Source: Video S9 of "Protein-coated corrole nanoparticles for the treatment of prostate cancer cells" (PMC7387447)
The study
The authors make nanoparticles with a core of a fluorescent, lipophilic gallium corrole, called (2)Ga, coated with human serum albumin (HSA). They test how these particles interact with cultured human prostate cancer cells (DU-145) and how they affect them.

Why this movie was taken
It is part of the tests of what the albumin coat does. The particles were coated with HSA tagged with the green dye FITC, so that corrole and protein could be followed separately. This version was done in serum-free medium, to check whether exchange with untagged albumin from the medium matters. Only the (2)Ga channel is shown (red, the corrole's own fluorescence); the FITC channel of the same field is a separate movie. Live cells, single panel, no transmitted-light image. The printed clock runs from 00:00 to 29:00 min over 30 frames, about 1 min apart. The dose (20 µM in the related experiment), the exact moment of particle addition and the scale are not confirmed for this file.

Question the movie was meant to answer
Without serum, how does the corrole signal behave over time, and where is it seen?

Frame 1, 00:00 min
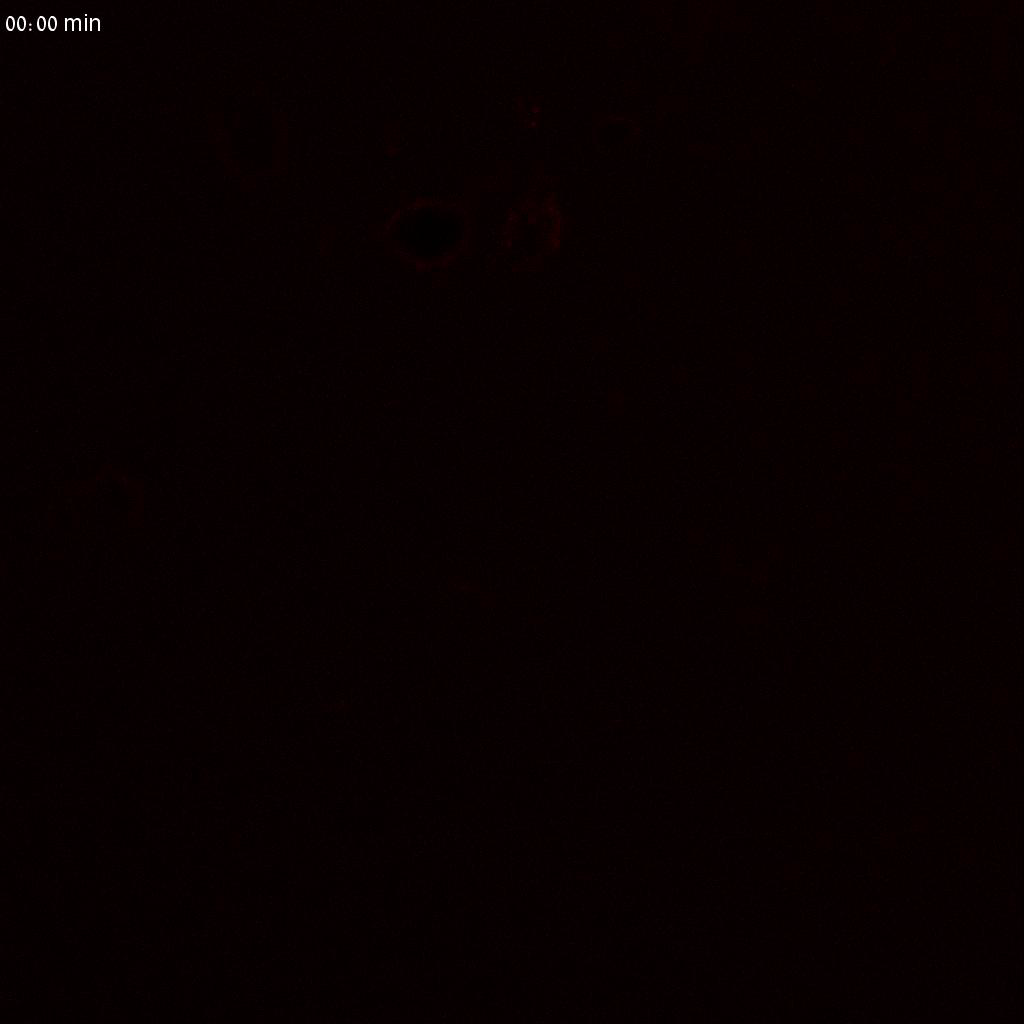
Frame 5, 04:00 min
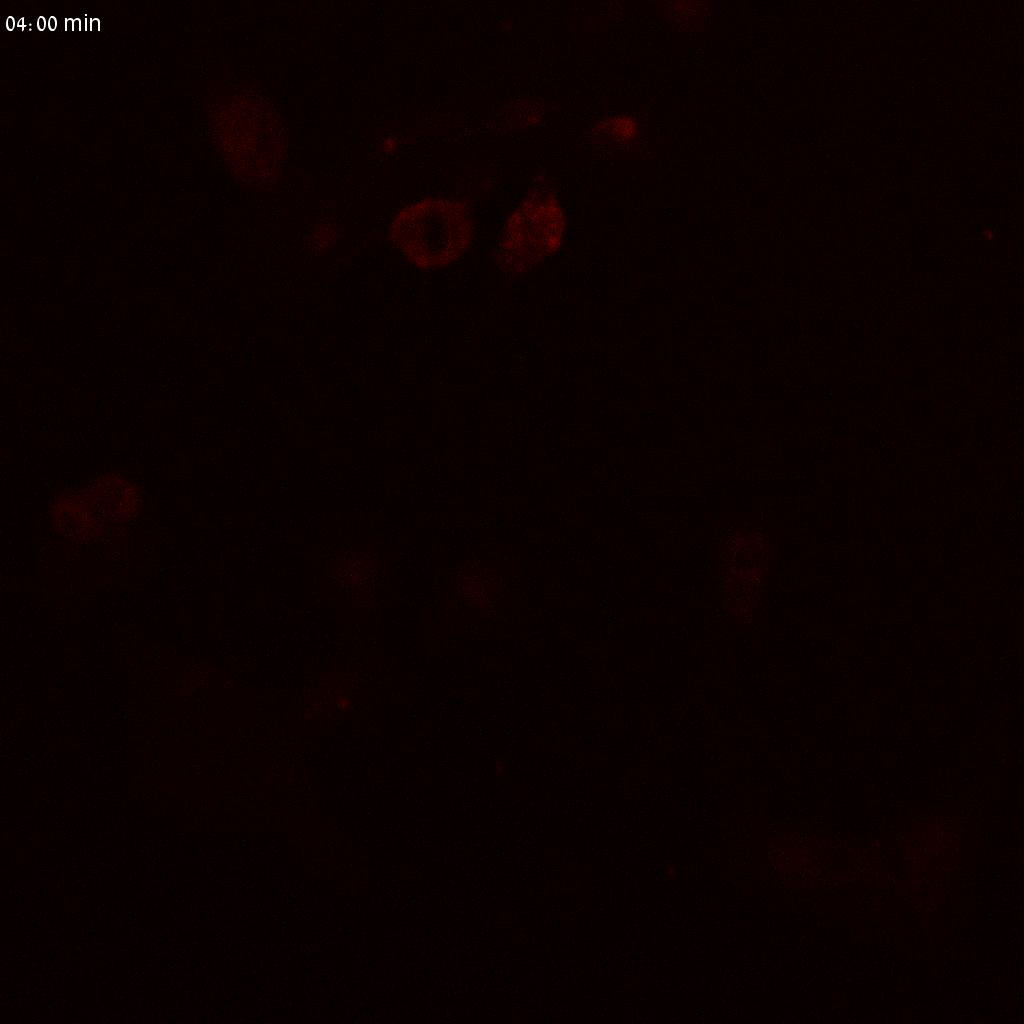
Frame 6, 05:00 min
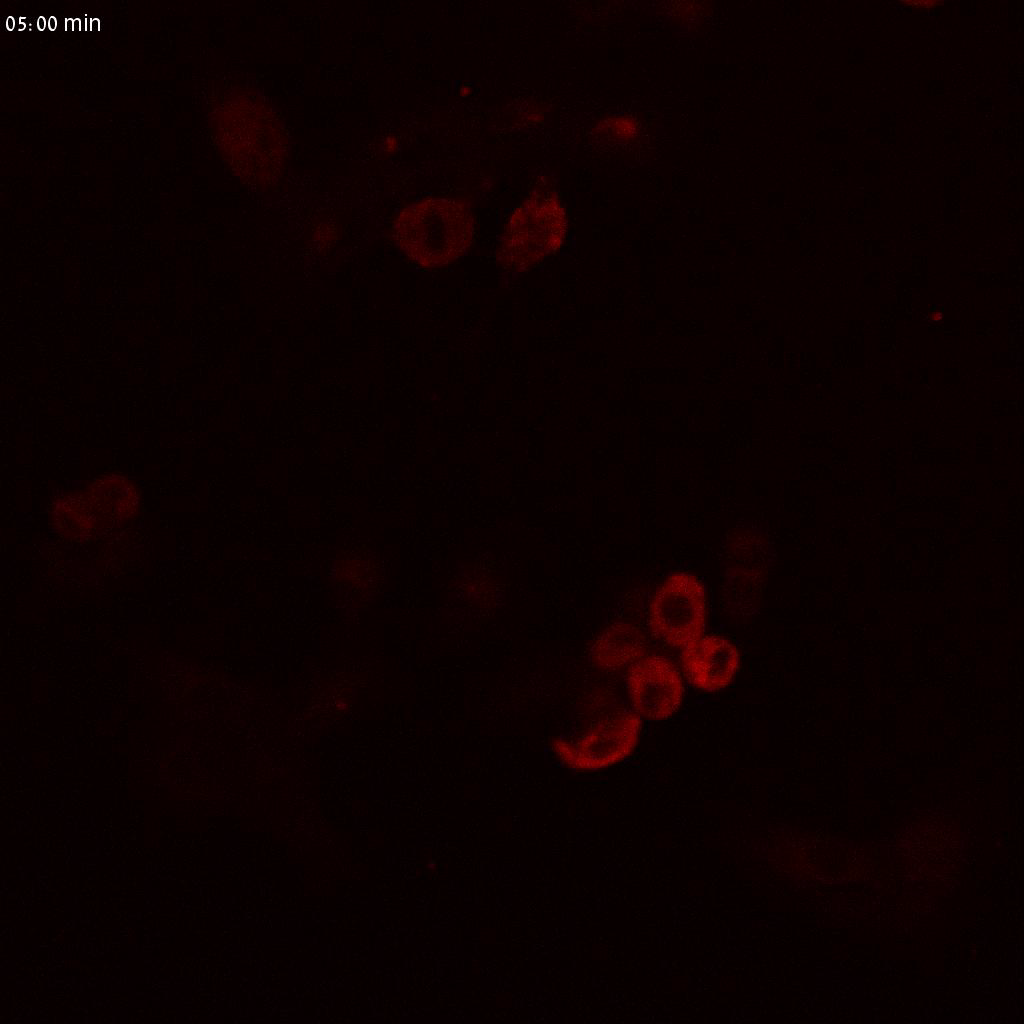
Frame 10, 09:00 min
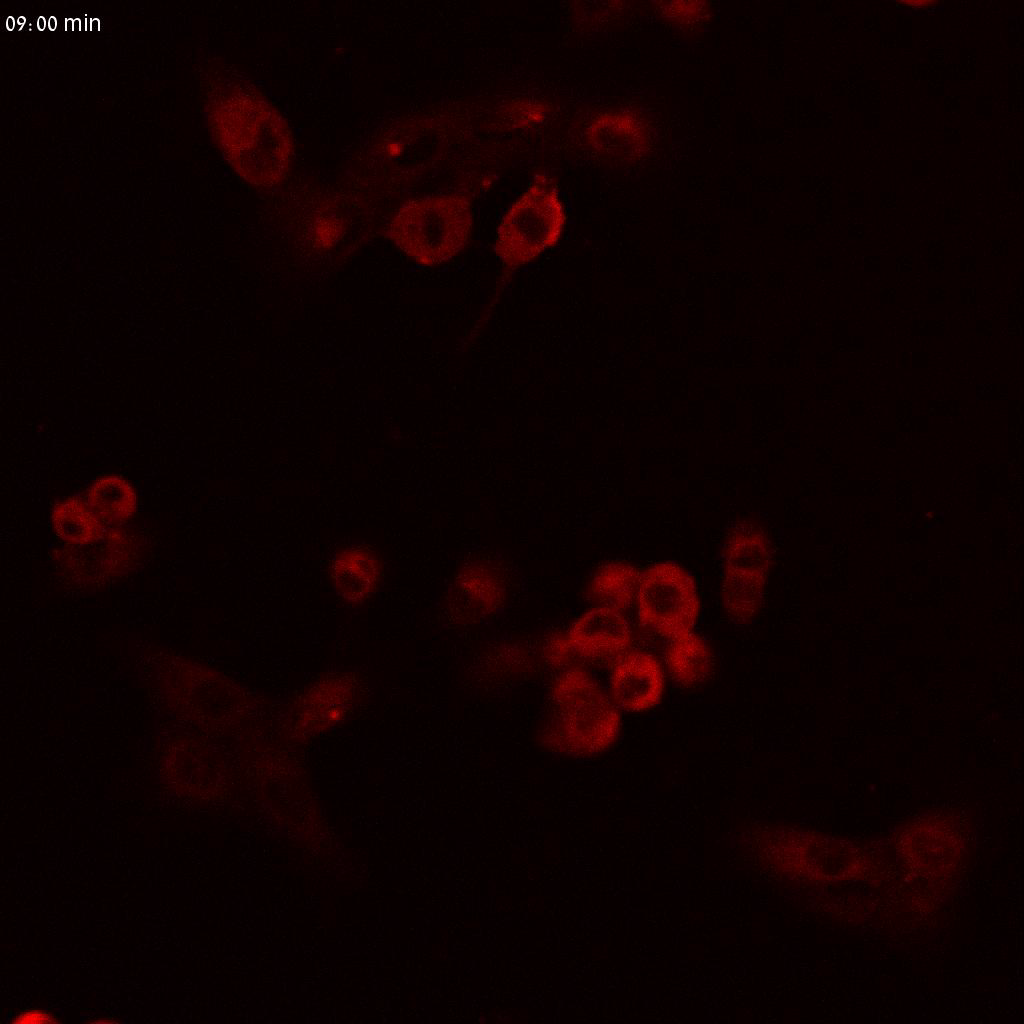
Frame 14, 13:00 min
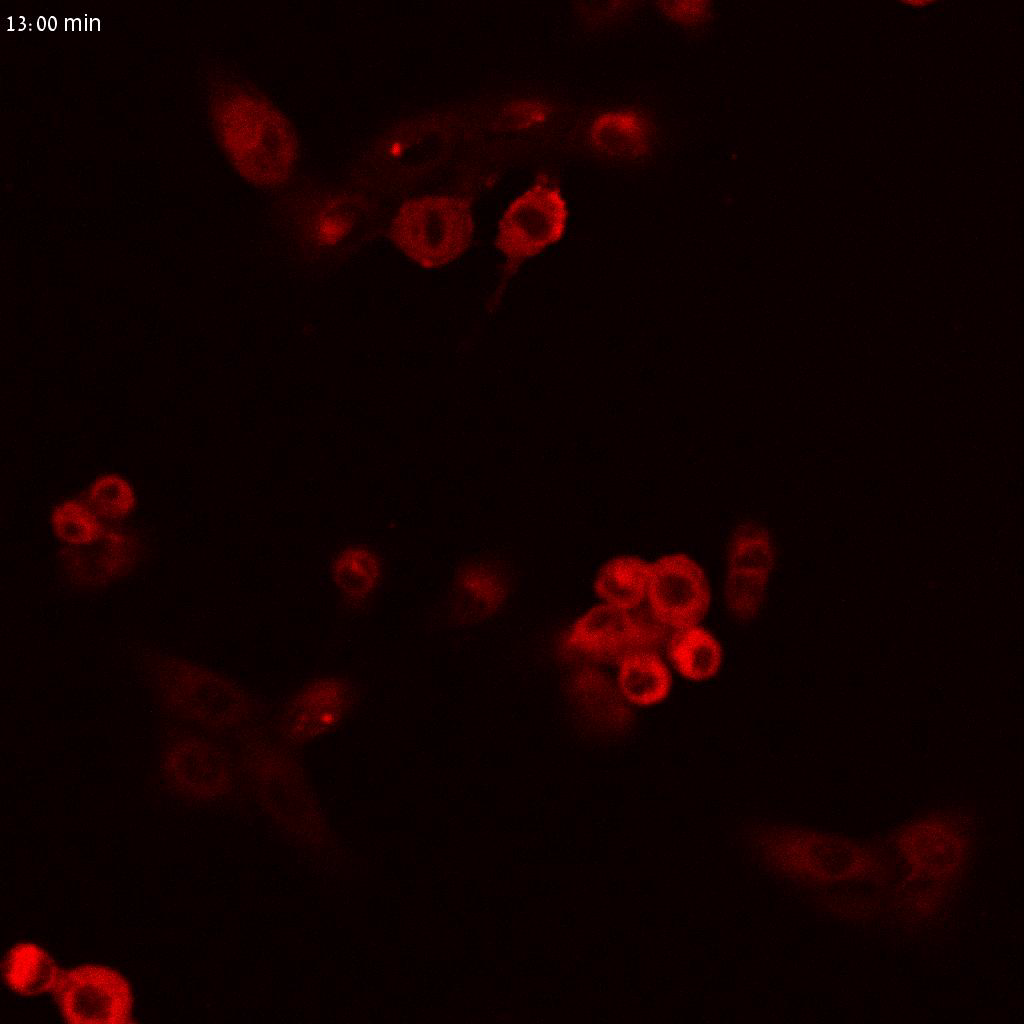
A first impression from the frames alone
Corrole loads cells from the surface inward within minutes while the albumin coat stays outside. Frames: (2)Ga appears first as faint rims (0-1 min), the labelled zone thickens inward by 4 min, and the cytoplasm is near plateau by 12-13 min with dark nuclei. The earlier notes record that the companion channel shows tagged albumin excluded throughout this period. Inference: the lipophilic core separates from its coat at or near the plasma membrane and spreads through membranes, so most of the visible corrole does not enter as whole particles. No added serum protein is needed. A small endocytic share is not excluded, because bright spots are present, and relief of quenching could exaggerate the rise.

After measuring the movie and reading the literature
Particle dye enters cells without its albumin coat
In the one cell clean enough to test, the red drug stains the edge first and then spreads inward over minutes while green albumin stays outside, which fits the release at the cell surface that the source paper already reports.

Only one of three measured cells shows clean loading from the edge inward while labelled albumin stays out. All three have a brighter rim than interior at 0-1 min. The round upper cell keeps its outline over frames 1-14: its core starts darker than the medium, and core-to-rim rises from about zero at 2 min to 0.38 at 4 min and 0.81 at 12 min. Half-rise comes at 6 min at the edge and 9 min deep inside. Its inner FITC stays at 5-19% of the medium, so focus or leakage does not explain the red rise.

The other two cells are against a general claim. The spindle cell has no inward order in half-rise, and its core-to-rim ratio goes up and then down. The left cell's core equals its rim by 3 min. Their inner FITC reaches 37% and 45% of medium, when their FITC shadows become shallower. Focus fits this, but slight albumin entry is not excluded.

The plateau at 12-13 min is not confirmed: the three cells are at 73-84% of their 17-min value, and whole-field red is at about 42% of its final rise. Flat cells cannot test edge-first loading, because they lie mostly outside the optical section early on.

In Video 7, four of four measured cells go from rim to filled within minutes; in the free-base (2)H3 control, three of three do neither. Cells in Video 11 look dark in FITC until late (by eye).

The best reading is that corrole moves from albumin-bound carrier into the plasma membrane and on to inner membranes, mostly leaving albumin behind. The separation of two signals is seen; the mechanism is inferred. FRET, lifetime, quenching calibration and dual-label cold or inhibitor tests could not be run. The authors' 4 C result, surface signal only, counts against a purely passive route, while their albumin competition and endocytosis inhibitors favour surface release. Roughly half the corrole is on monomeric albumin, which is taken up similarly, so particles shedding a coat is not demonstrated.

None of this is new. The abstract states the mechanism and Results cites this movie pair for it. Nile Red particles in prostate cancer cells gave a close precedent in 2014. What remains is a depth curve for one cell and a caution about plateau and flat cells.

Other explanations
1. Monomeric (2)Ga-albumin rather than particles supplies much of the signal (about 50%; compatible with the best explanation). The two fractions hold similar amounts of corrole and give similar uptake. The movie cannot separate them.
2. Endocytosis of whole particles as main route (about 10%). For: no internal signal at 4 C; a few spots with FITC ratio up to 1.21. Against: little FITC inside, diffuse staining, inhibitors raise uptake.
3. Endocytosis with FITC dimmed in acidic vesicles (about 7%). Against: staining is diffuse rather than mainly in spots. Not tested.
4. Focus change or rounding: about 5% as the cause in the round cell; likely a part in the spindle and left cells and a large share in flat cells.
5. Relief of quenching exaggerates the rise (about 40% as a contributor). It would not by itself create inward order. Not tested.
6. Leak through damaged membrane (about 3% in frames 1-14). The round cell turns FITC-positive only at about frames 24-25.

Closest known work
PMC7387447 (opened; the source): same observation, same movie pair, same conclusion. Left over as new: only a depth-resolved curve for one cell.
PMC4355425 (opened; Snipstad 2014): prostate cancer cells with Nile Red polymer particles. Nile Red enters in minutes, a slower-leaking second dye appears in spots after about half an hour; inhibitors and 4 C have no effect; conclusion is contact-mediated transfer. Differs in carrier and in the 4 C result.
PMC6381154 (passages opened; same group 2019): protein-corrole particles in DU-145, where (2)Ga names a different corrole; fast uptake, ER and lysosome location, endocytosis suggested.

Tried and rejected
Focus or rounding as cause of inward order: rejected for the round cell (stable outline, r = -0.60), kept for spindle, left and flat cells. Saturation: rejected. Red spots as intact particles: no median FITC excess, but the test was not calibrated on a known particle, so it is weak. Flat cells as support for edge-first loading: dropped. Spot flatBL2 missed its cell and was discarded. Round-cell segmentation from about frame 21 is unreliable because a neighbour merges and FITC later fills the cell.

